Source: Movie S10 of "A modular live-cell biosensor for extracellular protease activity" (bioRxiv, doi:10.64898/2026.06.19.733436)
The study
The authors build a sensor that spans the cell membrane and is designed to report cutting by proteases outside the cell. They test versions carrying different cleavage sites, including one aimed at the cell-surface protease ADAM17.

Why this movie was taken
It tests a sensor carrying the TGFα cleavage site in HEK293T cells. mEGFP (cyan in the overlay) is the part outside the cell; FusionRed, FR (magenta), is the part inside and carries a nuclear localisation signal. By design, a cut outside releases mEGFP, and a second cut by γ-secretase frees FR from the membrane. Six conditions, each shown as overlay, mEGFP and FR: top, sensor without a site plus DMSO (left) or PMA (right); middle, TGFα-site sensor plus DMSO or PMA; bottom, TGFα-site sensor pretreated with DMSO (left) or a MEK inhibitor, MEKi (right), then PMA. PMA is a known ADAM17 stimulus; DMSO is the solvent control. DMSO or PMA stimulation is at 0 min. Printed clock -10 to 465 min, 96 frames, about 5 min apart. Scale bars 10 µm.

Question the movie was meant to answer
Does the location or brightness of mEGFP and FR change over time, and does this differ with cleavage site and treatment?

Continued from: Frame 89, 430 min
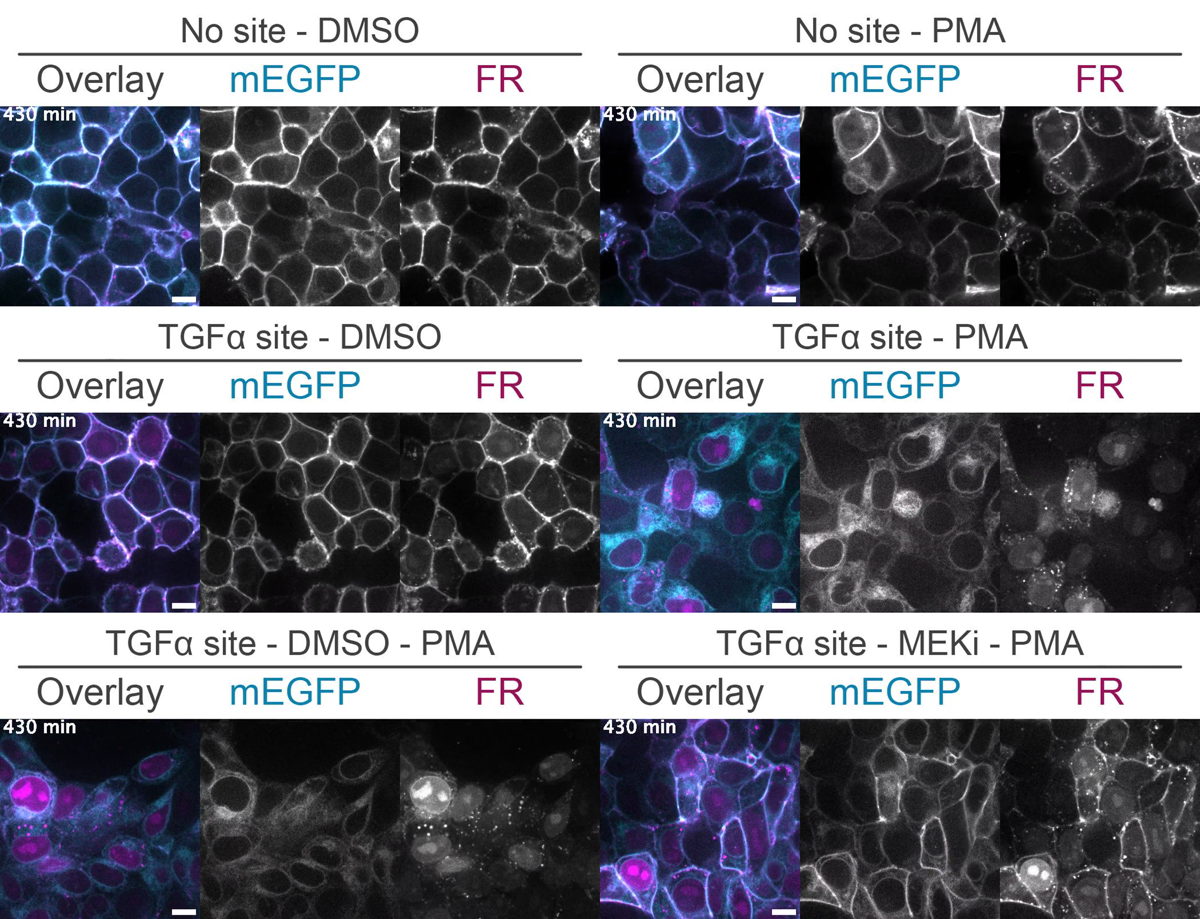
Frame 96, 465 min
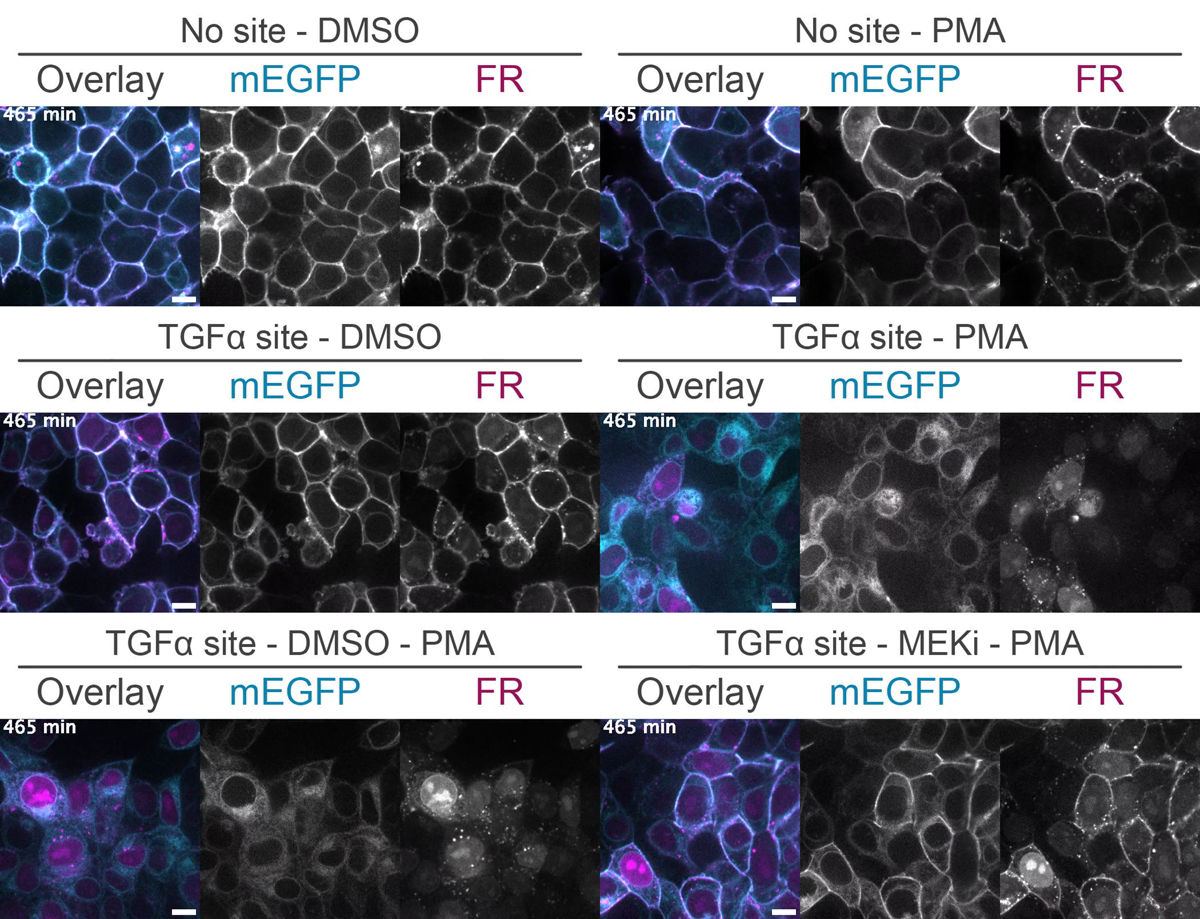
The sensor ends in the two states it reached early on, while no-site cells under PMA close the gap between their groups. The upper cells spread downward from about 450 min and meet the lower ones by 465 min, with mEGFP and FR together along the joined borders, so loosening under PMA was not a lasting loss of adhesion.

TGFα-site cells given PMA, alone or after DMSO, still lack clear borders after more than seven hours. In HEK293 cells, PMA used up mature ADAM17 and no shedding was detected six hours after it was added (PMC5059621), so cleared borders this late need not mean continued cutting; slow delivery of new sensor could explain them. Nuclear FR has faded in both groups though mEGFP rims remain. The brightest DMSO-pretreated nucleus dims while wholly in view, so leaving the field is not the cause; FR turnover, dilution or bleaching could be. FR has also dimmed in the other four groups, which favours bleaching as part of it.

MEKi-treated cells keep borders with faint to moderate nuclear FR and one persistently bright nucleus, so MEK inhibition strongly restrains release but may not abolish it. In TGFα-site DMSO cells, the ruffled neighbour becomes rounder without visibly dividing. A no-site DMSO cell also rounds up, perhaps for mitosis.

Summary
The sensor turns a cut outside the HEK293T cell into a signal in its nucleus. By design, a surface protease sheds mEGFP, then γ-secretase frees FR, whose localisation signal carries it into the nucleus. At -10 min both markers outline cells in all six conditions, with some nuclear FR in TGFα-site cells, suggesting slow basal cutting. After PMA, TGFα-site cells gain nuclear FR from about 30 min, in most cells by 50 min, and most borders lose both markers by 90 min. DMSO-pretreated cells lag, still hold many borders at 90 min, and nearly match this state by 120 to 140 min. Both groups then keep cleared borders to 465 min, with FR in nuclei and nucleoli and mEGFP in a reticular, probably ER, pool. MEKi-treated cells keep their borders; their nuclear FR rises only modestly, apart from one bright nucleus at the field's edge from about 205 min. No-site cells under PMA divide, stretch and re-form contacts, yet both markers stay at their surfaces. DMSO-only cells also keep their borders, even through two divisions in the TGFα-site group.

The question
Yes: both markers change location, and the large shift needs the TGFα site and PMA together. Comparing -10 and 140 min shows it best. Typical nuclear FR roughly doubles at its peak in both uninhibited TGFα-site PMA groups, rises by less than half in MEKi and TGFα-site DMSO cells by 140 min, and stays low without the site. Border mEGFP falls by about a third with PMA alone and 40% after DMSO, but changes little in the other four groups. Brightness is harder to read later: FR dims in all six conditions after about 200 to 300 min, so late values mix biology with probable bleaching. Cells also move, drift in depth and differ in expression, and each condition is one field. ADAM17 and γ-secretase were not blocked here; in a companion movie of the same sensor, the ADAM17 inhibitor TMI preserves border mEGFP under PMA, and DAPT leaves FR at the membrane after mEGFP is lost.

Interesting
1. Borders stay cleared from 90 min with PMA alone, and from about 140 min after DMSO, to 465 min, although reticular mEGFP persists. In HEK293 cells PMA degrades mature ADAM17, and no shedding was detected after six hours (PMC5059621), so late clearance may reflect slow delivery of sensor rather than continued cutting. Confidence in the clearance is high, in the cause low. Adding an ADAM17 inhibitor at plateau, with and without a secretion block, would test whether new sensor refills the surface.

2. FR concentrates in bright intranuclear spots, clear at 140 and 465 min, even in the bright MEKi-treated nucleus. They are probably nucleoli; clusters of basic residues can drive RNA binding and nucleolar localisation (PMC2668802). Confidence is fairly high; a nucleolar marker and a different localisation signal would test it.

3. Nuclear FR fades late in both uninhibited PMA groups, including one nucleus fully in view, while mEGFP rims remain. Bleaching probably contributes, since FR also dims in the controls. Turnover or dilution of freed FR may add to it: in the companion movie, total FR falls much further after PMA than where DAPT holds it at the membrane, though cell numbers change. Confidence is low to moderate; reduced illumination, z-stacks and proteasome inhibition would separate these.

